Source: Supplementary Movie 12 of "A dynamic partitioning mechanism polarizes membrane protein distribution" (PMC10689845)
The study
The authors use live-cell imaging, mainly in Dictyostelium discoideum amoebae, to ask how different classes of membrane proteins come to be distributed over the plasma membrane, and whether they exchange with the cytosol.

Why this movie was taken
It is part of a series of global receptor activation tests. Differentiated Dictyostelium cells are pre-treated with 5 µM Latrunculin A (blocks actin polymerization) for about 25 min, then chemoattractant cAMP (10 µM final) is added to the chamber at time 0 to activate the cAR1 receptors all over the cell. The cell co-expresses GFP-R(+8)-Pre, a short synthetic prenylated peptide carrying +8 charge, and PHCrac-mCherry, a biosensor for the lipid PIP3. The same cell is shown twice: left, green, should be GFP-R(+8)-Pre; right, magenta, should be PHCrac-mCherry (inferred from the colours). Laser scanning confocal, 2.5 s per frame; printed clock from -20 s to 65 s; a label marks cAMP stimulation. Scale bar 10 µm.

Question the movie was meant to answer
Where in the cell are the peptide and the PIP3 sensor before and after global cAMP stimulation, and does either distribution change with time?

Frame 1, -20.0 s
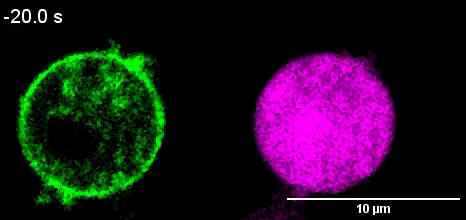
This Dictyostelium cell is unstimulated, with its two reporters in opposite places: GFP-R(+8)-Pre on the plasma membrane, PHCrac-mCherry in the interior. The peptide is probably held on the inner leaflet by its prenyl group and by attraction between its eight positive charges and anionic lipids such as PIP2 and phosphatidylserine, so its binding should depend partly on surface charge. It outlines the cell as a nearly continuous rim, with weaker internal patches that are probably endomembranes and denser tufts at two sites that may be membrane folds or remnants of protrusions. PHCrac fills the cell without a rim, so PIP3 is low. It is about a tenth brighter in a rounded region, roughly 3 µm across, that excludes the peptide. Dictyostelium nuclei are about 2 µm wide [PMC11816917], so this may be the nucleus plus the organelle-poor cytoplasm around it.

The cell is nearly spherical, about 8.5 µm across, as expected when Latrunculin prevents the actin assembly that shapes pseudopods. Signalling can therefore be read largely without actin-driven shape change. In earlier work, cAMP-bound cAR1 acts through G proteins and Ras to activate PI3K, and the resulting PIP3 recruits PHCrac transiently before the response adapts. Uniform cAMP will test whether the peptide stays bound, or leaves for the cytosol, as the inner leaflet's lipids and charge change.

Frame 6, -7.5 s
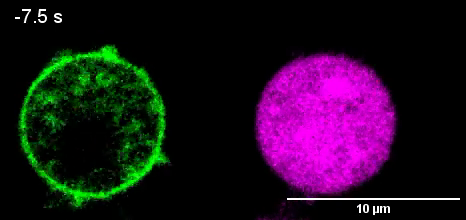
The cell is still at rest: the peptide keeps its hold on the plasma membrane and PIP3 stays low, so both reporters have a stable baseline before cAMP arrives. GFP-R(+8)-Pre outlines the whole circumference without a lasting gap, and PHCrac-mCherry remains inside with no rim. The cell also stays round and the same size, consistent with Latrunculin still blocking actin assembly.

The small surface tufts are mobile: the dense one near the top weakens while others appear nearby and on the lower flank. Some briefly carry faint PHCrac too, so at least those probably contain cytoplasm, as soft protrusions would, rather than being simple membrane folds. The internal peptide patches also rearrange within seconds, probably endomembranes drifting through the focal plane.

The peptide-free region moves about a micrometre toward the cell centre, and PHCrac's slight excess moves with it. The sensor therefore fills this region, which argues against a vacuole and fits the nucleus with organelle-poor cytoplasm around it. By -7.5 s a separate compact PHCrac patch has appeared near the top, over peptide-bearing endomembranes; because it precedes cAMP, it is not part of the response.

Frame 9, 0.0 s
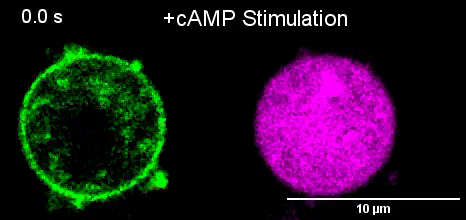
The cell is still in its resting state as cAMP is added. GFP-R(+8)-Pre remains around the whole plasma membrane and PHCrac-mCherry remains inside without a rim, so no PIP3 rise is detectable yet. That is expected, because cAMP must first reach the receptors and signal through G proteins and PI3K before PIP3 builds up. This is the last baseline for both reporters.

The surface is active before any response. On the lower flank, a small tuft swells within 2.5 s into a broad, peptide-rich protrusion, then narrows to a compact knob joined to the cell by little visible membrane. Faint PHCrac accompanies it, so it probably holds some cytoplasm. With actin assembly blocked, a pressure-driven bleb or collapsing membrane folds are plausible; this change cannot be credited to cAMP.

PHCrac still fills the peptide-free region, slightly brighter there than elsewhere, and the compact patch near the top persists beside it.

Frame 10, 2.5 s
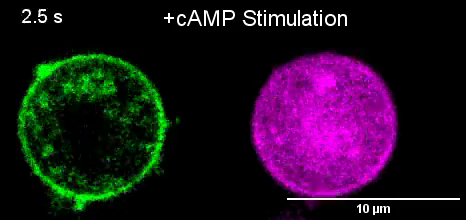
The cell has begun to respond: PIP3 is rising on the plasma membrane within about 2.5 s of cAMP addition. PHCrac-mCherry now forms a faint rim, clearest along the lower half and sides, while the cytoplasm just inside it dims, as expected if sensor moves from cytosol to membrane. From earlier work, the likely route is cAR1 through G proteins and Ras to PI3K. That this starts under Latrunculin suggests it needs no new actin assembly. The weaker rim at the top could reflect uneven cAMP arrival or simply the rim's faintness.

GFP-R(+8)-Pre keeps its continuous hold on the membrane, so this early PIP3 rise has not visibly displaced it. The knob on the lower flank is gone from this plane and a tuft has appeared at the upper left, continuing the pre-stimulus surface activity.

PHCrac now stays brightest centrally, roughly over the peptide-free region; a nuclear pool exchanging slowly with the cytosol would explain this, strengthening the nucleus interpretation.

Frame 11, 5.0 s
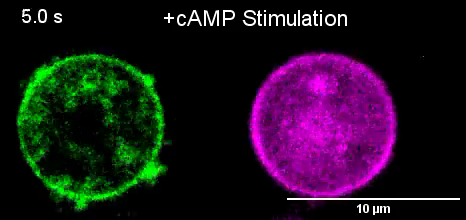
PIP3 keeps building and now covers almost the whole plasma membrane. PHCrac-mCherry has gone from a faint, patchy rim to a nearly continuous one, about 1.7 times as bright as the cytoplasm just inside it, strongest along the sides and weaker at the top. That cytoplasm has lost about a third of its sensor since cAMP was added. PIP3 synthesis therefore probably still outpaces its breakdown. With the upper membrane now joining in, the earlier unevenness was at least partly a delay. Peptide does not brighten along the same rim, so extra folded membrane is an unlikely cause.

GFP-R(+8)-Pre still encircles the cell, and its rim is no dimmer than at 2.5 s. The interior does change: peptide-bearing patches move in on the central peptide-poor region and roughly halve its area. With the rim holding, this looks more like endomembranes shifting, or the cell turning slightly in the focal plane, than peptide released from the membrane.

Peptide-rich tufts now stand on the right flank without obvious PHCrac, so these may be membrane folds with little cytoplasm. PHCrac's central excess is now clearer, as expected if a nuclear pool lags behind the depleted cytosol. Its separate upper spot overlaps peptide patches and may instead mark endomembranes.

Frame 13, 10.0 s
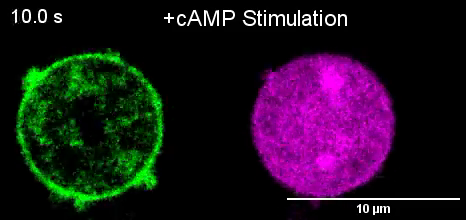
The cell is ending its first PIP3 response: breakdown now outpaces synthesis, so PHCrac-mCherry is leaving the plasma membrane. The rim is weaker but still clear around most of the cell at 7.5 s, and by 10 s only faint stretches remain, mainly on the lower right, while the dimmed peripheral cytoplasm refills. The 5 s rim was therefore near the peak of the response. With saturating cAMP probably still present, this looks like adaptation rather than loss of stimulus; in earlier work, Ras and PI3K signalling subside while PTEN removes PIP3.

GFP-R(+8)-Pre stays around the whole membrane through this rise and fall, with no loss of rim brightness. Inside, peptide patches continue to close in, shrinking the peptide-poor region to about 2 µm. The added signal is patchy rather than an even haze, so moving endomembranes remain the likelier source, though a small release cannot be excluded.

PHCrac's central excess falls back to its resting level of about a tenth, which fits a pool exchanging slowly with the cytosol. Two compact PHCrac patches stand out: the upper one lies where a patch was already present before cAMP, while the lower one overlaps little peptide and its identity is unclear. Surface tufts persist, the upper-left one bulging further.

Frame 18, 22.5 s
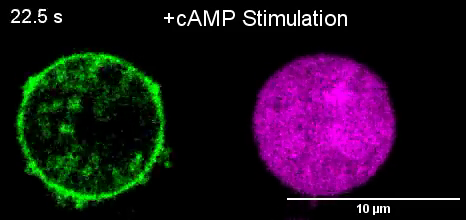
The cell has adapted: PIP3 on the plasma membrane stays low although cAMP was not, as far as we know, removed. PHCrac-mCherry forms no distinct rim from 12.5 s onward and remains spread through the cytosol, so the first response was a single brief pulse. Cells treated with Latrunculin B responded to a uniform cAMP analogue with a similarly transient PHCrac recruitment [PMC8362602]. A second, patchier phase known from motile cells is not visible yet.

The peptide's main change is internal and temporary. Its patches crowd the cell centre most at 12.5 s, when interior peptide is about 45% above its pre-cAMP average relative to the membrane, then draw back by 20 s as the peptide-poor region reopens nearer the right side. GFP-R(+8)-Pre keeps its rim throughout, without a matching loss. Endomembranes moving through the plane explain this best; their timing after cAMP may be coincidence, and a small, brief release cannot be ruled out.

The two compact PHCrac patches shift but persist to 20 s; at 22.5 s the upper one remains, while a broader PHCrac-rich area covers the peptide-poor region. mCherry retained in lysosomes is one possible source of the compact patches. Surface tufts still turn over: the upper-left bulge flattens while another forms on the right flank, briefly with faint PHCrac.

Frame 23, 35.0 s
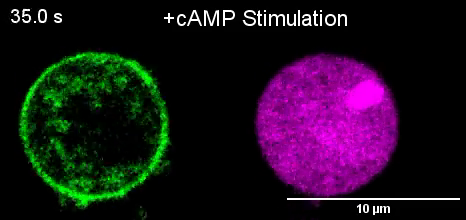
The cell remains adapted: PHCrac-mCherry stays in the cytosol without a membrane rim, so no second PIP3 phase has appeared by 35 s. GFP-R(+8)-Pre still surrounds the cell, with no sign of release.

The main event is internal. Of the two compact PHCrac patches, the lower one fades while the upper one, long present near the top, brightens from 27.5 s and shifts toward the upper-right periphery, becoming an oval body about 2 µm long. It is solid and takes shape inside the cell, about a micrometre from the membrane at first, unlike a PIP3 patch on the plasma membrane. The remaining cytosol dims only slightly, in line with a slow decline that probably reflects photobleaching. A compartment holding mCherry, perhaps a lysosome, moving into the focal plane is more likely than new PIP3 synthesis, though aggregation cannot be excluded. It borders weak peptide patches rather than filling the large peptide-poor region, where PHCrac is again slightly raised, so it is unlikely to be the nucleus.

The surface smooths as the upper-left bulge flattens after 30 s, while the tuft at the lower edge persists in the same place.

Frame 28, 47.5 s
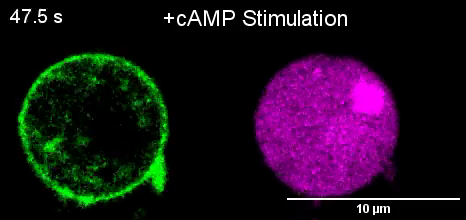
The cell stays adapted: PHCrac-mCherry remains in the cytosol without a rim, so plasma-membrane PIP3 shows no second rise by 47.5 s. GFP-R(+8)-Pre still covers the whole membrane, and its interior looks slightly sparser rather than fuller, which argues against delayed release into the cytosol.

The surface is active again, so the smoothing I described at 35 s was only a lull. Peptide-rich tufts appear at several sites by 37.5 s. The upper-right one lasts until 45 s and is gone from this plane at 47.5 s, while one on the lower right flank grows from 40 s into a broad protrusion, then narrows and lies along the cell. Its PHCrac is fainter than the cytosol while its peptide is dense, suggesting crumpled membrane around a little cytoplasm rather than a PIP3-rich patch. Similar tufts preceded cAMP, so this need not be a response to it.

The bright PHCrac body persists, wandering about a micrometre and changing outline, as a mobile internal compartment or aggregate could.

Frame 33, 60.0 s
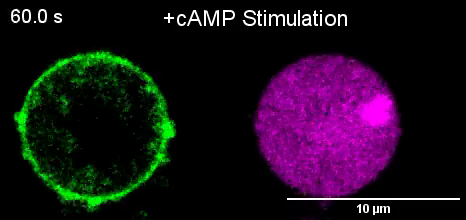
The cell stays adapted through 60 s. PHCrac-mCherry remains in the cytosol without a rim, so plasma-membrane PIP3 has not risen again. GFP-R(+8)-Pre keeps its hold around the whole membrane, and its interior is now at its emptiest, about half the level before cAMP, the opposite of what delayed release would give.

The bright PHCrac body drifts outward and meets the right edge at about 57.5 s. It travelled there as an intact body and peptide-rich membrane does not surround it, so it still looks like a mobile compartment or aggregate rather than a new PIP3 patch.

On the right flank, the protrusion largely disappears by 50 s. A broad one stands higher up at 52.5 s and narrows to a knob lower down by 57.5 s; at 60 s the knob is gone, leaving only thickened, peptide-rich membrane higher on the right edge. Faint PHCrac again suggests it held a little cytoplasm. Soft, weakly supported membrane swinging through the focal plane would explain such speed.

The peptide-poor region is now about 5 µm wide, against a nucleus of about 2 µm [PMC11816917], so it must include much organelle-poor cytoplasm. PHCrac remains slightly raised within it.

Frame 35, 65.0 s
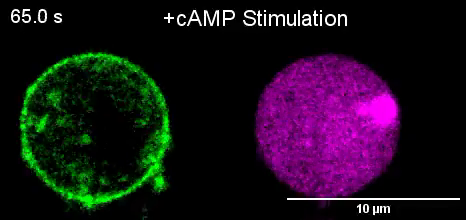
The cell ends adapted: PHCrac-mCherry stays in the cytosol without a general membrane rim, so the only clear global PIP3 rise was the pulse that peaked near 5 s. GFP-R(+8)-Pre still encircles the cell. Some internal patches sharpen by 65 s, but as discrete spots, more like endomembranes entering the plane than peptide released into the cytosol.

The bright PHCrac body settles against the right edge with a short tail pointing inward. The peptide rim beside it is neither thickened nor interrupted. Its depth and earlier travel still favour a compartment or aggregate, though a local PIP3 contribution at the contact cannot be excluded. On the lower right flank, a faint tuft condenses into a peptide-rich knob, so surface turnover continues.

Across the movie, PHCrac shuttles from cytosol to membrane and back, while the peptide shows no clear exchange: its rim ends within about 10% of its brightness at cAMP addition, and its interior signal rose and fell as patches without a matching change at the rim. If the peptide becomes polarized in other cells, lateral movement within the membrane is therefore plausible, but one cell in one focal plane could hide a small release.

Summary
CAMP-bound cAR1 is known to signal through G proteins and Ras to PI3K, which makes PIP3 on the inner leaflet. PHCrac-mCherry binds that PIP3 reversibly, so its move from cytosol to membrane reports the response. GFP-R(+8)-Pre probably stays bound through its prenyl group and its attraction to anionic lipids.

From -20 to 0 s the cell was round, as expected under Latrunculin, with peptide on the whole plasma membrane and on weaker internal patches, and PHCrac inside without a rim. After cAMP, PIP3 rose by 2.5 s, and PHCrac formed a nearly continuous rim near its peak at 5 s while the peripheral cytoplasm lost about a third of its sensor. The rim was weaker but still clear at 7.5 s, faint at 10 s and gone by 12.5 s, which fits adaptation under continued stimulus; Latrunculin B-treated cells gave a similar transient [PMC8362602]. No second global rise followed by 65 s. The pulse therefore needed no new actin assembly, provided the drug block was complete. The peptide kept its membrane hold throughout, while small surface tufts came and went before and after cAMP.

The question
For this cell the movie answers clearly for PHCrac and partly for the peptide. PHCrac is cytosolic before stimulation (-20 to 0 s), joins the membrane around the cell at 2.5 to 7.5 s, and is back in the cytosol by about 12.5 s. This shows that cAMP reached the cell and triggered signalling. GFP-R(+8)-Pre encircles the cell throughout, and its rim ends within about 10% of its brightness at cAMP addition, so global activation causes no clear exchange. The reservation is inside the cell: interior peptide rose as patches from 5 s, reached about 45% above its pre-cAMP average at 12.5 s, and was back by 20 s, without a matching change at the rim. Moving endomembranes are the likelier cause, but a small, brief release could be hidden in it. One uniformly stimulated, round cell cannot show whether the peptide moves laterally within the membrane.

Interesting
First, a compact PHCrac-rich body about 2 µm long brightens from 27.5 s, travels outward and settles at the right edge from about 57.5 s. It probably continues a fainter patch seen near the top since -7.5 s, before cAMP. It could be a lysosome retaining mCherry, an aggregate or, less likely, a local PIP3 structure. I am confident of its movement but not its identity. A lysosomal marker, mCherry alone, a PIP3-blind PHCrac mutant and PI3K inhibition would separate these.

Second, peptide-rich tufts swell, narrow and vanish within seconds despite Latrunculin, even before cAMP. They may be blebs or slack membrane folds swinging through the plane. Turnover is certain, its cause is not. Fast volumetric imaging with F-actin and myosin II markers, plus osmotic changes or myosin-null cells, would test this.

Third, the peptide-poor centre shrank from about 3.5 to 2 µm between 2.5 and 12.5 s, reopened by 20 s and widened to about 5 µm by 60 s. PHCrac was slightly raised there before cAMP, stood out most at 5 s, then returned to its resting excess. Slow exchange with a nuclear pool is possible, but the region is usually wider than the roughly 2 µm nucleus [PMC11816917], and its changes may come from the cell or its organelles shifting in depth. A nuclear marker, an endomembrane marker, photobleaching recovery and unstimulated Latrunculin-treated cells would test whether any of this depends on cAMP.

